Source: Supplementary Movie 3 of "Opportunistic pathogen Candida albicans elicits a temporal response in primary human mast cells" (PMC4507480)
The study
The authors mix human mast cells with C. albicans, a common human commensal and opportunistic pathogen, and use several assays, including live imaging, to study how the two affect each other.

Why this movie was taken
To watch individual mast cells and fungal cells together over hours. The mast cells are the human line HMC-1, stained with the membrane dye Vybrant DiI (orange). The fungus is a C. albicans strain (CAI4 pENO1-GFP-CyC1t) that makes GFP constitutively (green). The movie legend gives one fungal cell per mast cell (MOI 1); the related figure legend says MOI 0.1. Cells were kept at culture conditions on a Nikon A1R confocal microscope with a 60x objective. Methods: imaging from 30 min after infection, one frame every 10 min, for 16 h. Single panel; no clock or scale bar is visible in the frames supplied. The white arrow and asterisk were added by the authors to mark two places to watch; they are not part of the sample.

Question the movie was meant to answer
What happens to the mast cells and to the fungus, over time, when they are kept together?

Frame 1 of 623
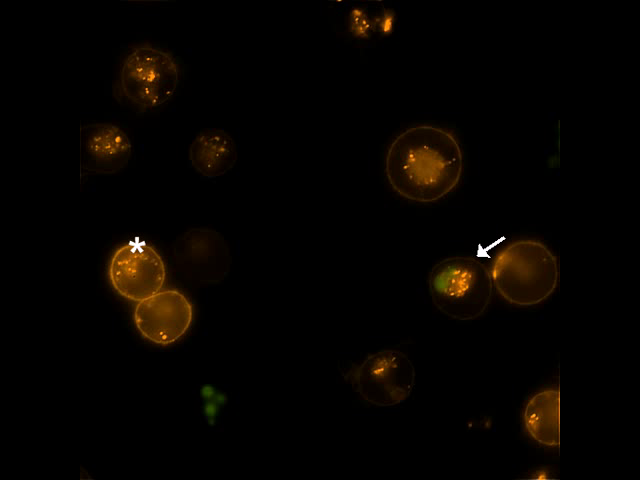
Two living cell types share this culture. HMC-1 mast cells are leukaemia-derived, immature relatives of the tissue mast cells that sit in skin and mucosa, where they sense microbes through surface receptors and release granule contents and cytokines; some can also engulf microbes. Candida albicans grows as budding yeast but, in warm, serum-containing medium, it can switch to hyphae, filaments that extend at their tips and help it invade or break out of host cells. The experiment asks which side gains over hours: whether mast cells capture and contain the fungus, or the fungus outgrows and damages them.

At the start, most mast cells are round and separate, with DiI outlining an apparently continuous plasma membrane. DiI also marks internal puncta, probably endosomes that have taken up labelled membrane. A few cells, including the asterisked one and its touching neighbour, have a more diffuse interior signal, which may reflect uneven dye loading or poorer membrane integrity.

The fungus is still compact: a free cluster of GFP-positive yeast, probably budding, lies near the asterisked pair, with no hyphae visible. In the arrowed mast cell, GFP lies within the cell outline beside crowded DiI vesicles, suggesting early uptake, although one optical plane cannot exclude a yeast attached above or below.

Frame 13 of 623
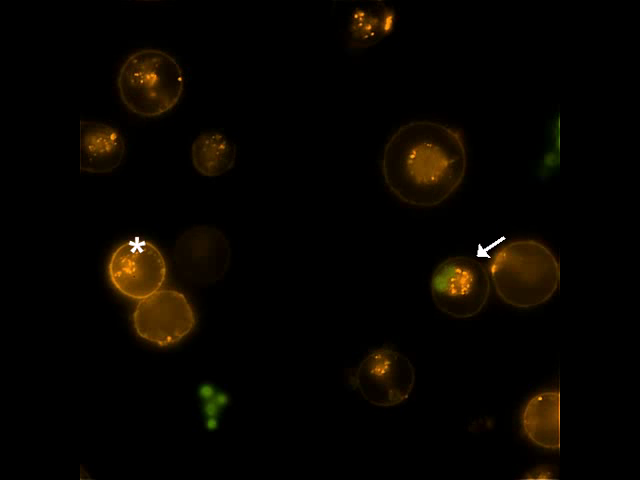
Roughly 20 minutes in, the first clear change is in a mast cell with no visible fungal contact. The largest mast cell, whose DiI fills a central mass inside a wide clear halo, swells: its rim stays smooth and closed but its diameter grows by about a tenth, while the mast cell adjoining the arrowed one keeps its size. Water entry through a leaky or stressed membrane would do this, and the dye in its interior suggests it was already unwell. Handling or light stress could explain it as well as fungal products.

The free Candida remain a compact cluster of round yeast with no germ tubes. Their sharper, stronger GFP probably reflects focus rather than new growth. More GFP signal has appeared at the field's edge, but growth there cannot be separated from cells drifting into view.

In the arrowed mast cell, GFP keeps its place beside the packed DiI vesicles and within the cell outline. This stable association fits internalised or firmly attached yeast, and the mast cell shows no rupture.

DiI puncta rearrange within the asterisked cell, so membrane traffic continues. Its touching neighbour has become slightly angular, perhaps through cortical actomyosin remodelling or early stress, with a continuous DiI boundary and no lysis.

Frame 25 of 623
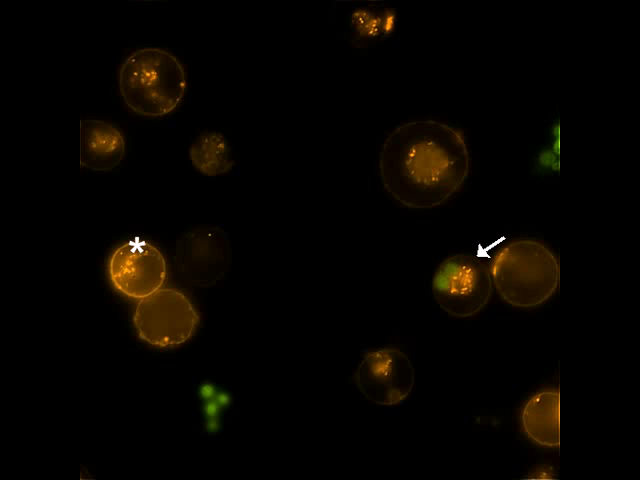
About 20 minutes on, the large uncontacted mast cell is still swelling: it is now about 15% wider than at the start, roughly half again its volume if it is a sphere, and its rim is still closed. Gradual swelling with an unbroken rim is what a cell losing control of ions and water does before it lyses; macrophages dying by pyroptosis swell by up to 50% before rupture, though within minutes [PMC6294780]. This cell may be on a slower version of that path, but no death marker is present.

The fungus remains in its yeast form. The free cluster keeps its compact arrangement, with no germ tubes and no clear gain in cell number. The GFP at the field's edge now resolves into several rounded yeast, through growth, drift or better focus. In the arrowed mast cell, the GFP separates into two touching rounded bodies, still tucked against the DiI vesicles: a mother yeast and its bud, or two yeast taken up together. Their GFP persists, so there is no sign that the mast cell is destroying them, and its own outline stays continuous.

The asterisked cell's neighbour keeps small bumps along its membrane, and a small cell farther away has become irregular, with a slight bulge. Both suggest cortical remodelling or early blebbing, again without visible yeast contact.

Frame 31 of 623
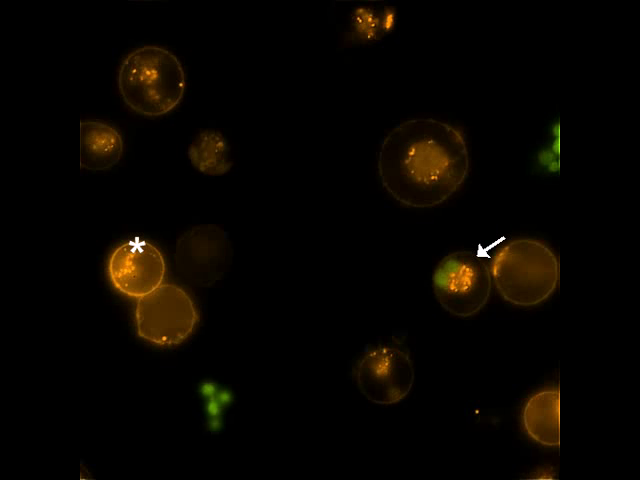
Neither side gains over these roughly 10 minutes, about one imaging interval. The free Candida keep the same four-cell arrangement with no new bud or germ tube. That is too short for a clear rise in yeast number, but at nearly 80 minutes after infection it hints that filamentation is slow to start here. In the arrowed mast cell, the paired yeast keep their GFP and their place against the DiI vesicles, so the association is holding without visible killing or host rupture.

The asterisked cell's DiI puncta now form a tighter band on one side, probably through microtubule-based endosome transport, though cell rotation could look similar. Its rim stays smooth and continuous, which makes uneven dye loading likelier than membrane damage as the reason for its diffuse interior signal. Its neighbour, with few puncta, remains angular and bumpy, and the small irregular cell keeps its bulge. This persistence suggests sustained cortical change, but neither cell is lysing or visibly touching fungus.

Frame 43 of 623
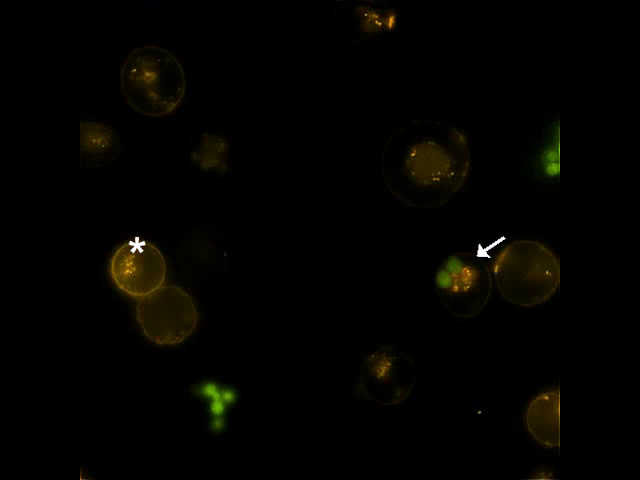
The free Candida begin to multiply. A small round body appears between two yeast of the cluster about 1.5 h after infection and is larger 10 minutes later, as a growing bud should be, and a faint extension starts from another yeast. There is still no germ tube. The two bodies in the arrowed mast cell also survive: they stay distinct, of similar size and GFP-positive beside the DiI vesicles, with no germ tube and no host rupture. Their matched size makes two full-sized yeast likelier than a mother with a small bud.

The large uncontacted mast cell has stopped enlarging but stays swollen, with DiI-rich membrane gathered along one side of its rim, so the injury has not been reversed. The mast cell between the free yeast and the arrowed cell has thin membrane veils beside its vesicle cluster. They were there from the start and change shape between images, so they are probably actin-driven ruffles, which in other phagocytes sample the surroundings, but no yeast is within reach. The small irregular cell becomes more lobed, strengthening the case for blebbing.

DiI dims abruptly in every cell while GFP persists, as it did briefly before, which points to acquisition or display rather than simultaneous membrane loss.

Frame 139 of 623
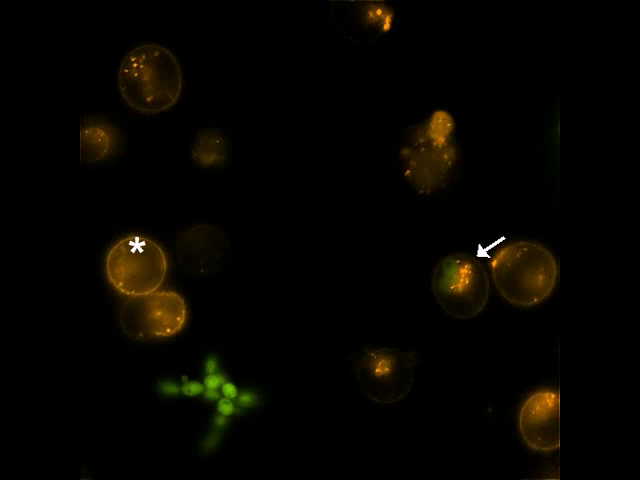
Over about two and a half hours, the first mast cell ruptures while the free Candida shift to active growth. The large uncontacted cell, swollen since the first hour, frays along its rim; at about 3.5 h the envelope disappears between two successive images, 10 minutes apart, and a rounded DiI-bright body comes away from the remaining mass. Slow swelling followed by sudden loss of the rim fits osmotic lysis. No fungus touches it, so soluble fungal factors, light stress or spontaneous death remain possible.

The asterisked cell's neighbour repeats part of this. It widens by nearly a tenth as its rim smooths, then within 10 to 20 minutes its DiI-rich contents gather to one side, leaving a faint bulge, perhaps a large bleb. The asterisked cell also widens slightly but keeps its smooth rim.

The free cluster becomes a branched colony with more cells, elongated arms and one long, tapering extension. This fits buds staying attached with early filamentation, though blurred arms leave true hyphae versus pseudohyphae unresolved. The dark holes in the GFP are probably vacuoles, which exclude the cytosolic reporter.

The yeast in the arrowed mast cell show no clear growth. Their GFP fades and blurs beside the DiI vesicles while the free fungus stays bright; killing, phagosomal acidification or loss of focus could explain this. The host outline stays intact.

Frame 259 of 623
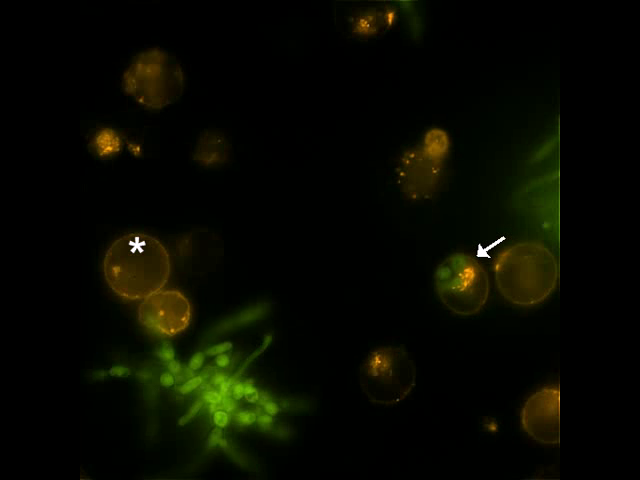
Over about three hours, the free Candida grow without visible restraint. The colony multiplies into a dense, branching mass that mixes rounded and elongated cells with filaments. Late on, one narrow, nearly parallel-sided filament lengthens steadily at its tip, as expected of a hypha, though septa cannot be resolved. More filaments enter from the field's edge.

The asterisked cell is swelling: it is about a fifth wider than in the first hour, while the mast cell adjoining the arrowed one has kept its size. That is the same gradual enlargement the large cell showed before it ruptured, and it began before any visible fungal contact. One branch of the colony reaches its neighbour. Blurred GFP now overlaps that cell's margin, so contact is likely, but penetration is unproven; this mast cell has lost its faint bulge.

The arrowed cell's yeast reappear as three or four rounded bodies, up from two, so they are alive and have probably budded there; focus explains much of the earlier fading. They remain dimmer and unfilamented than the free fungus, and sit against the host margin, suggesting slower or restrained growth inside a host whose outline is still closed.

The upper-left mast cell roughens, blebs, then loses its crisp rim; another cell has condensed beside a fragment. Both are probably dying without visible fungal contact, so direct piercing is not the only possible cause.

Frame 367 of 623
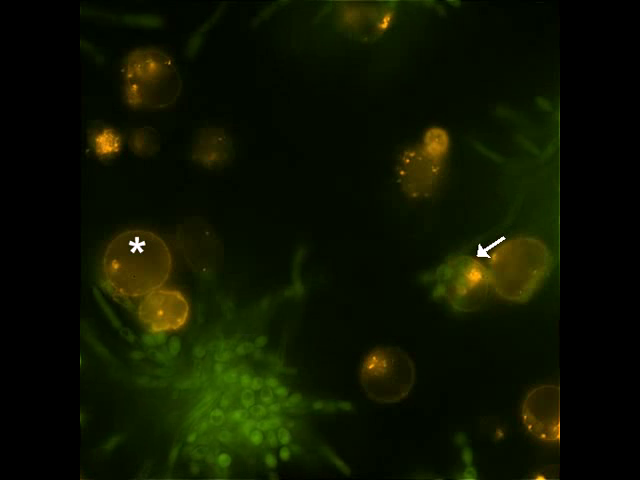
The arrowed mast cell loses its hold on the fungus, and Candida dominates by growing. Between about 7.8 and 8.3 h, the host outline opens on its fungal side and draws back from two rounded fungal bodies, leaving them outside it. Over the same half hour the DiI vesicle cluster shifts toward the adjoining mast cell. The fungus stays rounded and gains cells, passing the original host margin by about 10 h, so budding rather than hyphal piercing accompanies this breach. What remains of the host is a smaller, rounded remnant that keeps a DiI rim around its vesicles. Escape fits best, although yeast growing on top of the cell could look similar.

The free colony becomes a dense mat of yeast with radiating filaments. A fungal process climbs past the asterisked cell's neighbour to the asterisked cell's lower edge, other filaments run alongside, and rounded fungal cells pack against the neighbour, which is angular, perhaps indented. Both rims persist and the asterisked cell stays swollen, so contact alone has not caused lysis.

The adjoining mast cell, round until now, is flattened where a GFP filament grows along its far side, which probably pushes it toward the arrowed cell. The upper-left cell's rim is partly visible again, so its earlier loss was probably focus and does not establish death. An uncontacted mast cell keeps its rim and vesicle cluster.

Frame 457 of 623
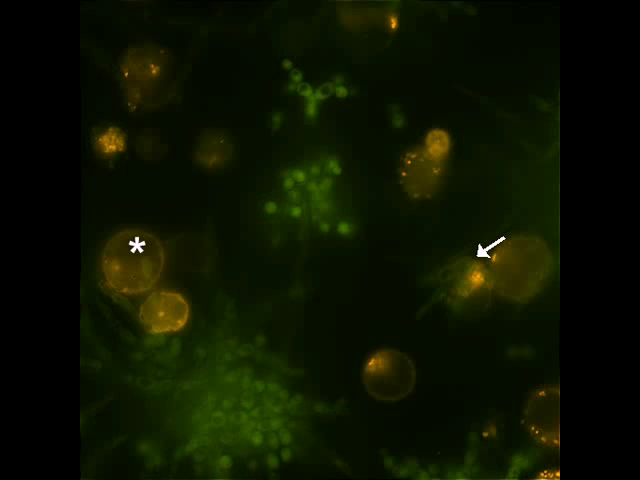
Candida now spreads by dispersal, while the established mat has almost stopped changing in this plane. A raft of about twenty or more round, GFP-bright yeast appears in empty medium between mast cells within one imaging interval, far too fast for budding, then separates into two groups within about 20 minutes. It was probably shed from a colony and carried in by medium flow. In biofilms, the topmost hyphal layers release yeast [PMC6106089], but its source here is unseen. The mat keeps nearly the same cells and filaments as it dims, so its expansion here has slowed; depleted nutrients, crowding or light exposure could do this, and growth in other planes is not excluded.

From about 11.8 h, a GFP spot appears over the asterisked cell and lengthens into a straight band, as a growing hypha above, below or inside it would. As it appears, the swollen cell loses about a tenth of its diameter but keeps a closed rim and remains wider than at the start, so the earlier swelling was real. Its neighbour also keeps its rim.

At the arrowed cell, a thin fungal process extends past the former margin by about 12.3 h. The remnant's rim stays traceable until then and is only partly visible by the end, around persisting DiI vesicles. Containment has failed, although blurring hides exactly when the remnant's membrane gave way.

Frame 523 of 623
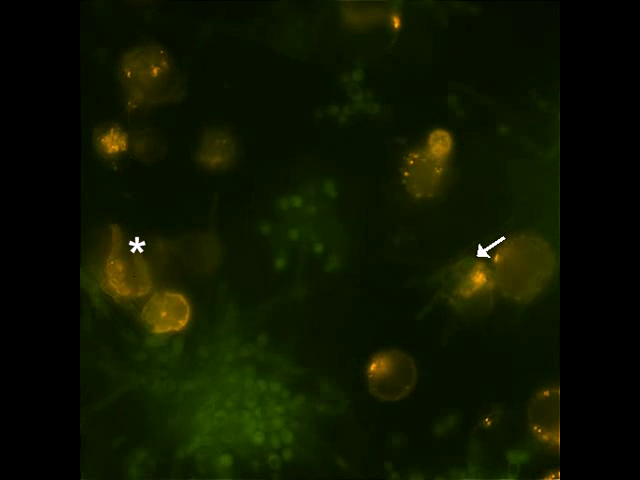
The asterisked mast cell now ruptures beside the fungus, the clearest contact-associated collapse so far. For the first hour it stays round with a closed rim, while the straight GFP band, probably a hypha, lengthens across its outline. Then, within one 10-minute interval at about 14.3 h, the upper and far rim vanish and the cell is already a wedge drawn out to a point. Over the next half hour it settles into folded membrane with a spike, and does not recover. Such sudden loss of a swollen, smooth contour suggests membrane rupture and escape of cytoplasm, leaving DiI-labelled membrane draped along the filament. Hyphal pushing or piercing could be the final insult, but the cell had been swollen for hours before the band appeared, so fungal membrane damage or a host lytic death programme could have weakened it first; one plane cannot show whether the band was inside.

Its neighbour keeps its rim despite contact, so contact alone does not fix the timing of death. At the arrowed cell, the first thin process keeps the same length while a second emerges on another side, so growth there continues at only some tips. The dispersed yeast blur and spread without visible filaments, probably drifting out of focus.

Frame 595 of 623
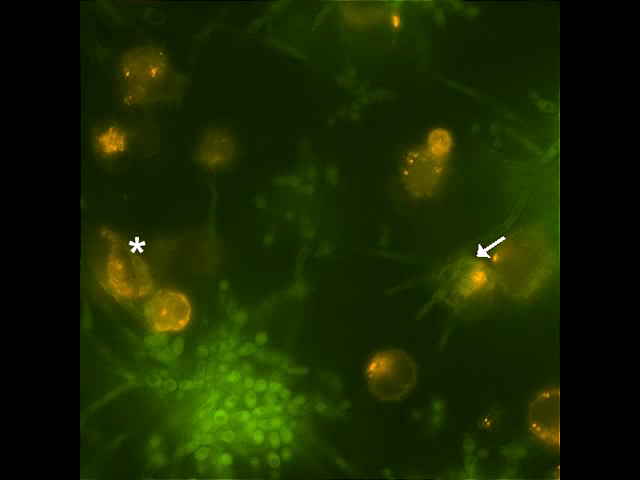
Candida occupies much of the culture, and no mast cell visibly contains it, but little new growth occurs in this plane. Over nearly two hours the main mat keeps almost the same pattern of rounded cells and filaments. The late appearance of denser growth at its edge comes with a brightening of the whole field, GFP and background together, so that fungus was probably revealed rather than newly made. Growth does continue around the arrowed cell's DiI vesicles: one filament lengthens well past the former host margin and a second extends slightly, as expected of hyphal tips, while the oldest visible process stays the same length. Limited nutrients, crowding or light exposure could slow most of the fungus while a few tips carry on.

The mast cell adjoining the arrowed one has a blurred outline overlapped by GFP at the end. It may be losing membrane integrity, though fungus growing over it or defocus could look similar. The asterisked cell stays crumpled, supporting irreversible collapse. Its neighbour keeps most of its rim despite fungal cells pressed against it, and the uncontacted mast cell stays round. The dispersed yeast remain blurred; filaments now lie nearby, but their origin is unclear.

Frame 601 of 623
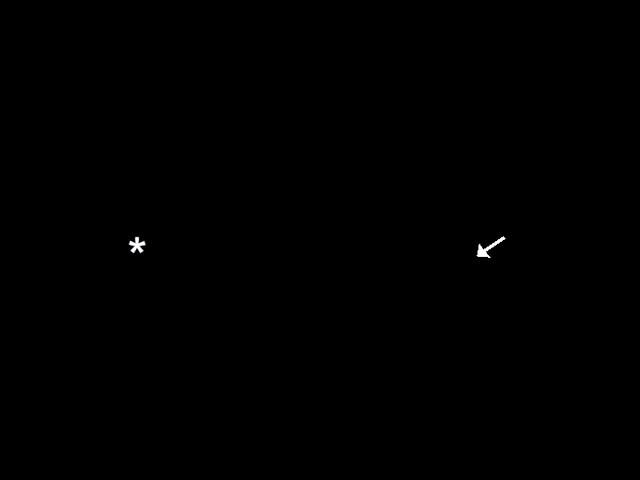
The co-culture shows no further biological change before the image signal ends. The asterisked mast cell stays crumpled, its neighbour keeps most of its DiI rim against the fungal cells, and filaments still radiate from the arrowed cell's DiI vesicles. DiI, GFP and the background then vanish together while the authors' marks remain, close to the stated 16 h limit, so the recording has probably ended. Death would not erase both labels at once, since even the collapsed mast cell kept its DiI.

The last visible state is therefore the outcome: Candida has outgrown these mast cells as both yeast and filaments, with one clear host collapse beside a probable hypha. Several mast cells keep rounded outlines, so host loss is uneven. Without a fungus-free control or a death dye, the movie cannot separate hyphal damage from soluble factors, a host death programme or light stress, nor settle whether the arrowed cell's yeast were ever inside it.

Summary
HMC-1 mast cells and Candida interact here through contact or uptake, fungal growth and host damage. Times are approximate, after infection. In the first hour the fungus stayed as yeast, with two bodies inside the arrowed cell's outline beside DiI vesicles; the free cluster was budding by 1.5 h, branching by 4 h and a colony of yeast and filaments by 7.5 h. Without visible contact, a large mast cell widened by about 15% in the first hour and lost its envelope suddenly at 3.5 h.

The arrowed cell's two fungal bodies became three or four by 7.7 h. Between 7.8 and 8.3 h the host outline opened on the fungal side and the DiI vesicles shifted toward the adjoining mast cell; a smaller remnant kept a traceable rim to about 12 h, when a filament projected out. A raft of yeast drifted in at about 12.7 h. The asterisked cell, swollen for hours, collapsed within 10 minutes at 14.3 h beside a probable hypha. At the end, near 17 h, fungus occupied much of the culture, although some mast cells stayed round.

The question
The movie answers partly. Candida survived, budded, filamented and spread (frames 43, 139, 259 and 367), with no visible killing or lasting containment. The mast-cell outcome is mixed. The large cell ruptured without visible contact (between frames 103 and 109), the arrowed cell's outline opened around growing yeast (frames 265 to 283), and the asterisked cell collapsed beside fungus (between frames 493 and 499). Others kept their outlines. Uptake followed by growth and escape is the likeliest reading of the arrowed cell, and is how the authors' movie legend describes it, but one optical plane does not prove it. Without a fungus-free control or death dye, the cause of death remains open, and secretion was not imaged.

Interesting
Two mast cells swelled before failing: the large one by about 15% in diameter, the asterisked one by a fifth, though the latter shrank somewhat before it collapsed. The asterisked cell's neighbour also swelled before its contents gathered to one side, while the mast cell adjoining the arrowed one kept its size over the same period. Both ruptures took one imaging interval or less. Pyroptotic macrophages also swell before rupture, but over minutes [PMC6294780]. Confidence is high for the swelling, low for the cause. A death dye, caspase-1 or gasdermin inhibitors, fungus-free imaging and candidalysin-deficient fungus would separate a host programme, fungal toxin and light stress.

The arrowed cell opened while its fungus was still rounded, whereas free fungus already made filaments. A phagosome may slow hyphal growth through acidity or poor nutrients [PMC6134096], and expanding yeast may stretch the host open before any hypha pierces it. Confidence is moderate for the order, low for the mechanism. Z-stacks, an outside-only fungal stain and a non-filamenting strain would test it.

The main mat changed quickly until about 10 h, then kept nearly the same pattern in this plane while a few filament tips still grew. Confidence is high for the slowing, low for its cause. Fresh medium, or imaging a previously unlit field at the end, would separate nutrient limits from light damage.

